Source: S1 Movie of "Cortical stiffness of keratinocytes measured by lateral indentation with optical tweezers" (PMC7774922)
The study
The authors use optical tweezers to push a microbead gently into the side of cultured adherent human keratinocytes, and compare the stiffness of the cell cortex in primary wild type (NHEK2), immortalized wild type (NEB1) and immortalized keratin 14 mutant (KEB7) cells.

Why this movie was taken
It illustrates the experimental protocol on one single, non-confluent live cell; the caption does not say which line it is or which bead speed was used (0.1 or 1 µm/s in the study). Brightfield, single panel, no fluorescent marker. The round object with a dark rim and bright centre is a silica bead, about 5 µm in diameter, coated with anti-integrin beta 1 antibody and held about 2 µm above the chamber floor. The laser trap, not visible, moves the bead at constant speed to indent the cell from the side and then withdraw. Chamber at 37°C. 120 frames; the movie is said to span over 2 minutes; the frame interval is not stated and no clock is printed. Scale bar 10 µm.

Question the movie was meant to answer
How do the bead, the cell and its surface behave during a lateral indentation experiment?

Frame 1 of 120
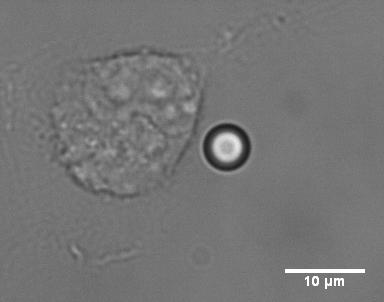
A single adherent keratinocyte is at rest, with its side wall about to be tested mechanically. Its surface is a plasma membrane tethered to a thin cortex of actin and myosin, whose tension resists quick local deformation. Beneath lies a keratin network, in basal keratinocytes largely keratin 5/14, linked to desmosomes and hemidesmosomes; in other work, loss of keratin markedly softened keratinocytes (reviewed in PMC8714116). Integrins anchor the cell to its substrate, so a sideways push should dent the cell rather than simply shove it away.

The body is about 19 µm across and packed with granules and rounder vesicle-like bodies; a curved line inside may be part of the nuclear envelope, though brightfield cannot confirm this. The flank facing the bead is smooth and nearly straight, without blebs or a dent, which suggests a membrane held taut between anchored points. Faint thin processes beyond the body are probably flat protrusions or retraction fibres.

The bead's dark rim is still about 1.4 µm from this flank, so the cortex appears unloaded. Once they touch, the bead's antibody could bind β1 integrin, so withdrawal may test adhesion as well as recoil. The depth of indentation for a given trap force will report cortical stiffness.

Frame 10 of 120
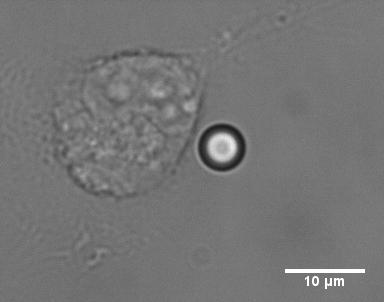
The cortex is still not visibly loaded: the wall facing the bead stays smooth, with no dent, while the gap to the bead's rim narrows to about 1 µm. The trap holds the bead still for about four frames, then advances it roughly 0.6 µm at an even pace. If the 120 frames span about two minutes, that is near 0.1 µm/s, the slower of the study's speeds. At that rate, actin crosslinks and myosin would probably have time to rearrange during indentation, so the response should be partly viscous.

The cell remodels meanwhile. Below the body, a thin, elongated surface fold shortens into a curled tuft, probably an actin-driven ruffle. It begins changing before the bead moves and lies away from it, so this looks like spontaneous activity.

A smoother area near the upper margin now shows a curved border. It may be the nucleus, in which case some bodies I called vesicle-like could be nucleoli.

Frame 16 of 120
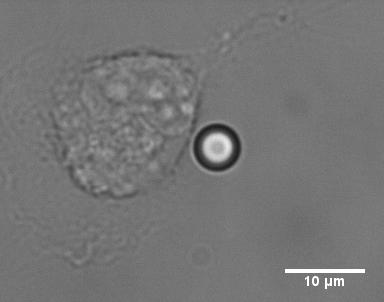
The cortex is probably still unloaded, although the keratinocyte itself is shifting slightly. The bead advances another 0.6 µm at an unchanged pace, leaving its dark rim roughly 0.6 µm from the wall while its bright halo begins to overlap it. A wall pushing back would slow the bead or turn it aside, and neither happens. Over the last few frames the flank and the rounded bodies just behind it move away from the bead by 0.2–0.3 µm. The thin process and the upper margin appear to shift by a similar amount, so this looks like whole-cell movement or a focus change rather than a load carried inward through the cortex. Integrin binding cannot be seen.

The smooth region's lower border is clearer and lies close to where the bead will touch. If it is the nucleus, the nucleus may soon add to the resistance.

Away from the bead, the curled tuft opens into a long fold, then a faint, scalloped sheet. This fits an actin-driven ruffle unfolding and spreading, so the earlier shortening was one phase of a cycle rather than lasting retraction.

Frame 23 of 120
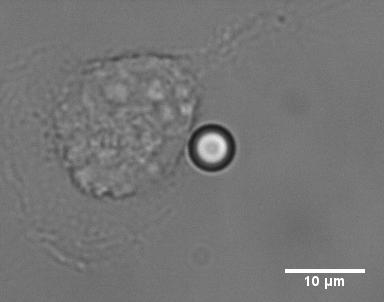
The bead is just reaching the keratinocyte's flank, but the cortex does not yet push back measurably. The bead advances roughly 0.7 µm at an essentially unchanged pace, and its halo meets the sloping wall partway through. By the last frame any lag behind the earlier pace is only hundredths of a micrometre, so contact is starting at most. The wall loses its single straight course beside the bead, but the halo crosses it there, so this cannot be taken as a dent. The flank above has edged about 0.1–0.2 µm inward and the rounded bodies behind it have moved little, which continues the earlier slow cell movement or focus change rather than showing a transmitted push.

The fold on the free side lengthens into a ridge, and faint arcs now curve round the cell's far side. This fits an actin-driven lamella spreading and ruffling. The process near the upper corner also becomes broader and more striped. Activity began before contact, so it is probably spontaneous; a small focus change may exaggerate these outlines.

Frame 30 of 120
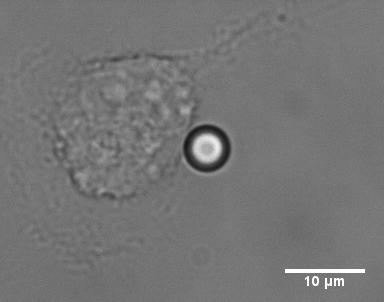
The keratinocyte's cortex now pushes back. The bead covers only about 0.6 µm and gradually falls behind its earlier pace, until it trails by roughly 0.1 µm. It also begins to slip sideways, by about 0.1 µm, down the slope of the tilted wall. The trap moves along one line, so both shifts are what a contact force acting at right angles to that wall would produce. The bead's dark rim now reaches or slightly crosses the original wall line, so indentation is probably still a few tenths of a micrometre. The cortex yields far more than the bead is held back, as expected for a soft surface under a light load.

The bodies behind the contact and the upper margin move by only about 0.1 µm, so the cell is not being pushed along its substrate. A small load would bend the actomyosin cortex locally before much keratin or nucleus is engaged, though neither can be resolved here.

On the free side, the long ridge bows into an arc, then fades into broken scallops. The ruffle is probably flattening back into the lamella as its actin turns over, continuing the cycle that began before contact.

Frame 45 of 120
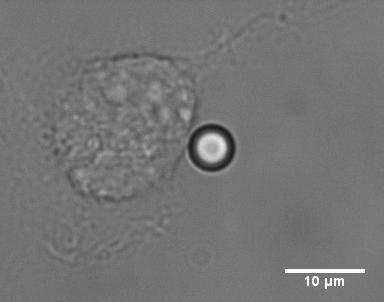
The keratinocyte's cortex takes its peak load and then gives it back as the trap reverses. The bead advances only another 0.3 µm while slowing to about half its pace, so that by frame 34 it trails the expected path by 0.2–0.3 µm and sits about 0.15 µm aside along the sloping wall. It then turns at about frames 34–35 and withdraws roughly 0.85 µm. From the start of the lag to the turn, the bead sinks in by roughly half a micrometre, so the push is shallow. Trap force scales with the bead's displacement from the trap centre, so this lag is the force signal, although trap stiffness is not given.

During withdrawal the lag and the sideways slip fade together, mostly by about frames 42–45. The wall still runs up to the bead's edge and no pit remains, so the cortex probably springs back as the bead retreats. Integrin binding to the antibody could also be drawing the membrane outward, but the halo hides the contact. The cell body stays put.

On the free side, a new sharp fold rises, lengthens and sweeps partly toward the body before fragmenting. This fits actin-driven ruffling with rearward flow, continuing through both loading and unloading.

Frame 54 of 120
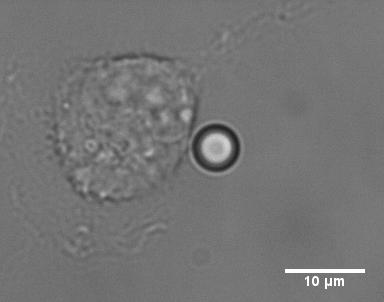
The keratinocyte's wall is now held to the bead and drawn outward with it, so contact has turned from push to pull. The bead keeps pace with the trap until about frame 49, then slows to roughly half its speed, although the cell can no longer be pushing against it. If the trap withdraws as fast as it approached, the bead lags by 0.2–0.3 µm by frame 54. Over the same interval the wall beside the bead moves outward by about 0.4 µm, slightly beyond its course before contact, while the flank farther away and the bodies behind it stay put. Delayed elastic recovery could carry the wall back but would not hold the bead, so adhesion is the better explanation, probably through antibody-bound β1 integrin. A brief pause of the trap could mimic the slowing, but not the wall's outward movement. The shallow indentation leaves no lasting dent at this resolution.

The curved border near the contact is sharper and not visibly flattened. If it is the nuclear envelope, the push left no obvious nuclear deformation, though a focus shift may be sharpening it.

On the free side, the old fold fades, then a small tuft and a short curved ridge rise nearby. This is probably another round of actin ruffling, with no clear change in pattern after unloading.

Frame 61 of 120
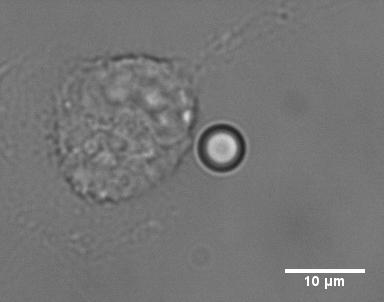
Adhesion between the keratinocyte's wall and the bead reaches its peak and then partly gives way. The bead withdraws about 0.75 µm, but unevenly: it stays at about half speed until frame 57, then runs faster than the trap's usual pace to about frame 61. If the trap moves at its earlier speed, the lag grows to roughly 0.35 µm and then shrinks by about 0.1 µm, as expected when some bonds let go or the held membrane suddenly lengthens.

From about frame 57 the smooth flank bends, and by now its upper and lower parts meet at a blunt corner facing the bead, perhaps 0.2–0.4 µm beyond the earlier wall line. The flank farther from the contact stays in place. Delayed elastic recovery should round the wall rather than sharpen it, so this favours a local pull, perhaps through antibody-bound β1 integrin coupled to the cortex. Because the bead now leaves the wall behind and the lag does not vanish, a thin membrane tether may be forming, though none is visible through the halo.

The possible nuclear border becomes traceable farther into the cell without obvious displacement, so this is more likely a focus change than deformation.

On the free side, the curved ridge fades into faint scallops, fitting the flattening of another actin ruffle, although the same focus change could exaggerate it.

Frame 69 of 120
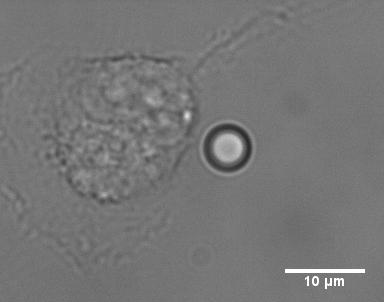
The keratinocyte's wall lets go of the bead's movement and relaxes slightly, while the bead leaves at an even pace. The bead withdraws about 0.9 µm, and a strip of clear medium opens between its halo and the flank. The wall nearest the former contact slips back by one or two tenths of a micrometre, as a cortex under tension would when a local pull weakens. The bead, however, makes up no more of its lag: it still trails the path expected from its approach speed by about 0.3 µm. A thin membrane tether pulling with nearly constant force would do this; tethers in other cells, such as neutrophils, can approach a plateau force (PMC8230032). A short trap pause would leave the same offset, and no tether is visible, so this remains a guess. A slight bend persists in the flank, perhaps partly the wall's own shape at this focal level.

The cell body stays in place. Its broad, thin lamella becomes traceable well beyond the body, with a scalloped margin and a sharper process near the upper corner. Because fine granules sharpen and the possible nuclear border fades together, focus has probably moved toward the substrate, revealing existing lamella rather than rapid spreading.

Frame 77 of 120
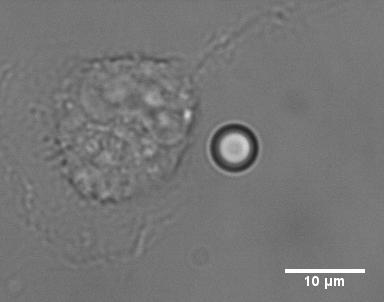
The keratinocyte's flank settles into a nearly straight, smooth line, with no visible sign of a strong pull from the bead. The bead withdraws another 0.7 µm at a steady pace, the gap of clear medium widens, and neither wall nor bead recoils. The blunt bend fades, most clearly after frame 73, as a cortex under actomyosin tension would smooth a leftover kink once the local pull has weakened. The possible nuclear border sharpens at the same time, so changing focus could also straighten the outline. The bead still does not make up its lag, so a thin membrane tether, too weak to bend the wall, remains possible.

The body and its rounded inclusions hold their positions, so anchorage survived the test.

On the free side, a short fold appears near the lower lamellar margin and sharpens into a ridge, while a fold at the far side shifts 1–2 µm toward the body. This directed movement is hard to explain by focus alone and fits actin ruffling with rearward flow.

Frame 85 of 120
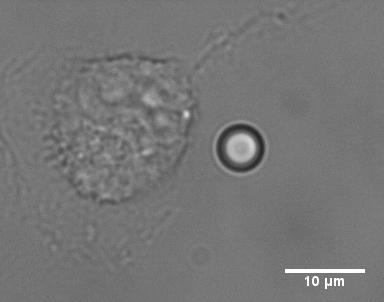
The keratinocyte's flank stays mechanically quiet and keeps a smooth contour while the bead withdraws another 0.7–0.8 µm at its steady pace. The nearly straight wall becomes gently convex toward the lower body, with no step or recoil that would mark a late membrane tether breaking. A cortex under actomyosin tension, balanced by pressure in the cytoplasm, would favour such a rounded surface. However, the possible nuclear border fades while fine granules sharpen, so the focus has probably moved toward the cell's base and may show a different contour. This weakens my frame 77 link between the straightened wall and a released pull, since the outline changes again without contact.

On the free side, the ridge near the lower lamellar margin fades within a few frames. A hooked fold then appears briefly beside it, around frames 81–82, before breaking into faint scallops. The short reappearance fits another actin ruffle rising and collapsing, though the focus shift may hasten its apparent loss.

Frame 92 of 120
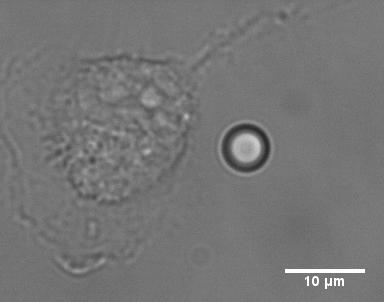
The keratinocyte's actin machinery raises a new ruffle at the lower lamellar margin, far from the bead. A faint line there at about frame 87 gives way by frame 89 to two curved folds. The outer one then thickens into a crescent and shifts perhaps 0.5–1 µm toward the body by frame 92, while the inner fold loses its separate outline. Actin polymerization probably pushed the membrane up from the edge, and rearward flow carried it back. The far-side lamellar border also sharpens, but granules near the cell's base do too, so a focus change probably reveals this existing edge. Focus alone would not explain the crescent's inward movement.

The indented flank shows no new dent, pull or recoil as the bead withdraws another 0.8 µm. Body inclusions stay in place, so the ruffle forms without visible displacement of the anchored cell body. Its resemblance to pre-contact activity again suggests spontaneous remodelling rather than a response to the push.

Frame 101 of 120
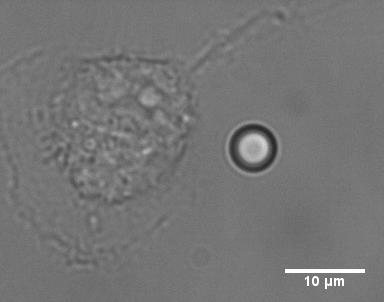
The keratinocyte's latest ruffle collapses while folding spreads sideways along the lamellar margin. From about frame 93 the crescent shortens to a straight bar about 1 µm closer to the body, then breaks into scallops by frame 99. Meanwhile a thin fold beside it lengthens by perhaps 4 µm, mostly between frames 95 and 97, and curves up toward the indented side before shrinking to a short segment. Actin polymerization probably fades in one stretch of edge as it rises in the next, with rearward flow carrying the old fold inward. Fine granules and a far-side arc also sharpen, so a focus shift may exaggerate these outlines, but it hardly explains the bar's inward movement.

The new fold lies roughly 11 µm from the contact site and follows earlier activity, so a response to the push is possible but unsupported. The flank shows no pull or recoil as the bead withdraws another 0.9 µm or so, giving no sign of a late membrane tether breaking.

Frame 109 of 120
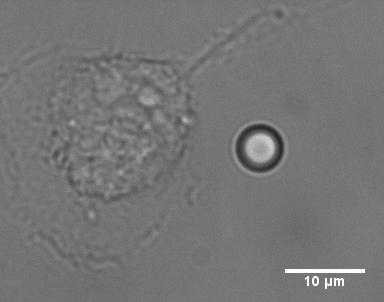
The keratinocyte keeps renewing ruffles along its free lamellar margin, now including a stretch nearer the tested flank. The old scallops fade by about frame 104 and leave only a faint granular arc through frame 106. By frames 108–109 two sharp folds have risen there, one a bar roughly 6 µm long and the other a crescent beside it. New actin polymerization along the margin probably lifts the membrane again. Process outlines and the far-side lamella sharpen too, so focus may exaggerate the suddenness.

A short hooked fold also appears below the indented flank by frame 108. It lies about 6 µm from the contact site, closer than the ruffle in my last note. A delayed response to the push or to β1 integrin engagement is conceivable, but continued sideways spread of the existing ruffling is simpler.

The bead withdraws another 0.8 µm at its steady pace, and the flank shows no outward pull or recoil. The whole body shifts only about 0.1 µm away from the bead, too little to separate slow cell movement from drift.

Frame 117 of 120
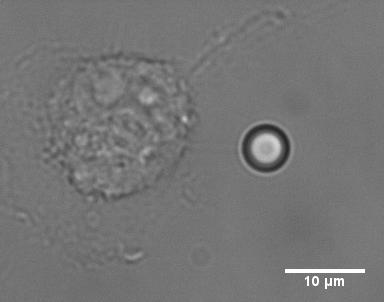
The keratinocyte's lamellar margin runs through another brief ruffle. The old bar breaks into scallops by about frame 114, as a thin fold beside it juts outward from about frame 111. By frame 117 only a short bright crescent remains, roughly 2 µm closer to the body than the fold's outer tip had been. Actin polymerization probably pushed the fold out before rearward flow and disassembly folded it back. The hooked fold below the flank fades too, so it gives no support for a lasting response to the push. The possible nuclear border sharpens while lamellar outlines fade, so focus probably rises from the substrate and hastens their loss.

The flank remains smooth as the bead withdraws another 0.7–0.8 µm. A very faint straight streak now joins it to the bead at the height of the former contact, and it recurs through these frames, reaching the bead each time. It is probably a thin membrane tether, perhaps held by β1 integrin, although it lies near the noise. A tether would explain why the bead never made up the lag it gained while leaving the wall, and a weak, steady pull need not visibly bend the cortex.

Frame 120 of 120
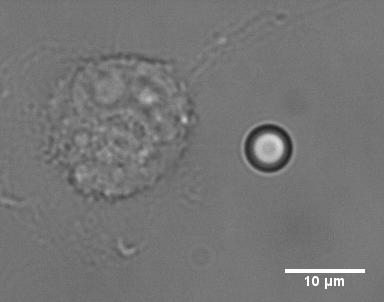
The keratinocyte ends the test with its tested flank smooth and its lamella still ruffling. The bead withdraws only another 0.3 µm, ending with its rim about 7.5 µm from the wall, and neither the flank nor the inclusions behind it follow. The faint streak between them weakens toward the noise in the last two frames, but the bead does not jump ahead, so a thin membrane tether may still be attached. No dent remains, consistent with a shallow, largely recoverable deformation of the cortex. Its stiffness would have to come from the bead's lag and the trap's stiffness, and this view does not give the latter.

At the lower lamellar margin, the short crescent grows a second arm by frame 118 and shifts about 1 µm toward the body as a hook. A far-side fold lengthens at frame 118, then sweeps 1–2 µm before shortening. Actin polymerization and rearward flow probably drive both, continuing activity present before contact. A small focus change may alter their sharpness, but hardly explains their movement.

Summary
The keratinocyte probably bears a sideways push through its membrane and actomyosin cortex, with keratin, cytoplasm and substrate adhesions resisting larger displacement; none of these structures is labelled. Times assume about 1 s per frame. The bead waits about 4 s, approaches at about 0.1 µm/s and touches the flank at roughly 23–28 s. As the cortex pushes back, the bead falls behind its steady pace by up to 0.2–0.3 µm and slips about 0.15 µm along the sloping wall, both peaking at 33–34 s. It turns at 34–35 s after sinking in by roughly half a micrometre, and the lag fades by about 42–45 s. The body is not visibly shoved along.

Withdrawal then turns into a pull. At 49–57 s the bead slows to half speed while the wall follows it outward by about 0.4 µm. At 57–61 s it moves faster than its usual pace and leaves the wall in a blunt corner, which fits adhesion and partial release. It never makes up the remaining lag of about 0.3 µm, and a faint straight streak between bead and flank late in the movie is probably a membrane tether. The wall near the contact regains its place, but the upper flank ends roughly 0.7–1 µm inward. Lamellar folds rise, move inward and fade throughout, probably through actin polymerization and rearward flow.

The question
The movie answers this largely. The bead approaches steadily (frames 5–22), is resisted (25–34), reverses (34–35), is held back (49–57), partly released (57–61) and withdrawn steadily until its rim is about 7.5 µm from the wall (120). The cell stays anchored, keeps ruffling and has no localized pit afterwards (54–120).

The halo hides the moment of touch and the exact depth; related work also found the contact point hard to determine (PMC8714116). Adhesion rests on the bead's slowing together with the wall's movement, while the tether is near the noise, and a brief trap pause could account for part of the lag. Without trap stiffness, recorded trap position or a comparison between lines, the movie cannot give cortical stiffness or show keratin 14's role.

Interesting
1. The bead's own motion carries the force signal: behind the trap's pace during the push (25–42), then held back during withdrawal (49–57). I am confident of the slowing and fairly confident that adhesion explains the second phase. Record trap position and stiffness, and compare control-antibody beads.

2. A constant lag after 61 and a faint streak best seen from about frame 97 suggest a tether lasting to the end; confidence is moderate to low. Use a membrane dye to see it, and switch the trap off to see whether the bead is drawn back.

3. Lamellar ruffles recur before, during and after contact, with folds moving inward by 1–2 µm (for example 89–92 and 117–120). This is probably spontaneous actin turnover: an NEB1 cell followed for 3 h in a companion movie, with no indentation shown, also raises and loses ruffles. Image labelled actin with no bead, an uncoated bead and the antibody-coated bead, with and without Arp2/3 inhibition.

4. The angular upper flank becomes rounder and lies inward by the end. This could be slow contraction, lasting deformation, ordinary cell movement or focus; confidence is low, as part of the shift precedes clear loading. Test with three-dimensional membrane imaging and unindented cells, then myosin inhibition.

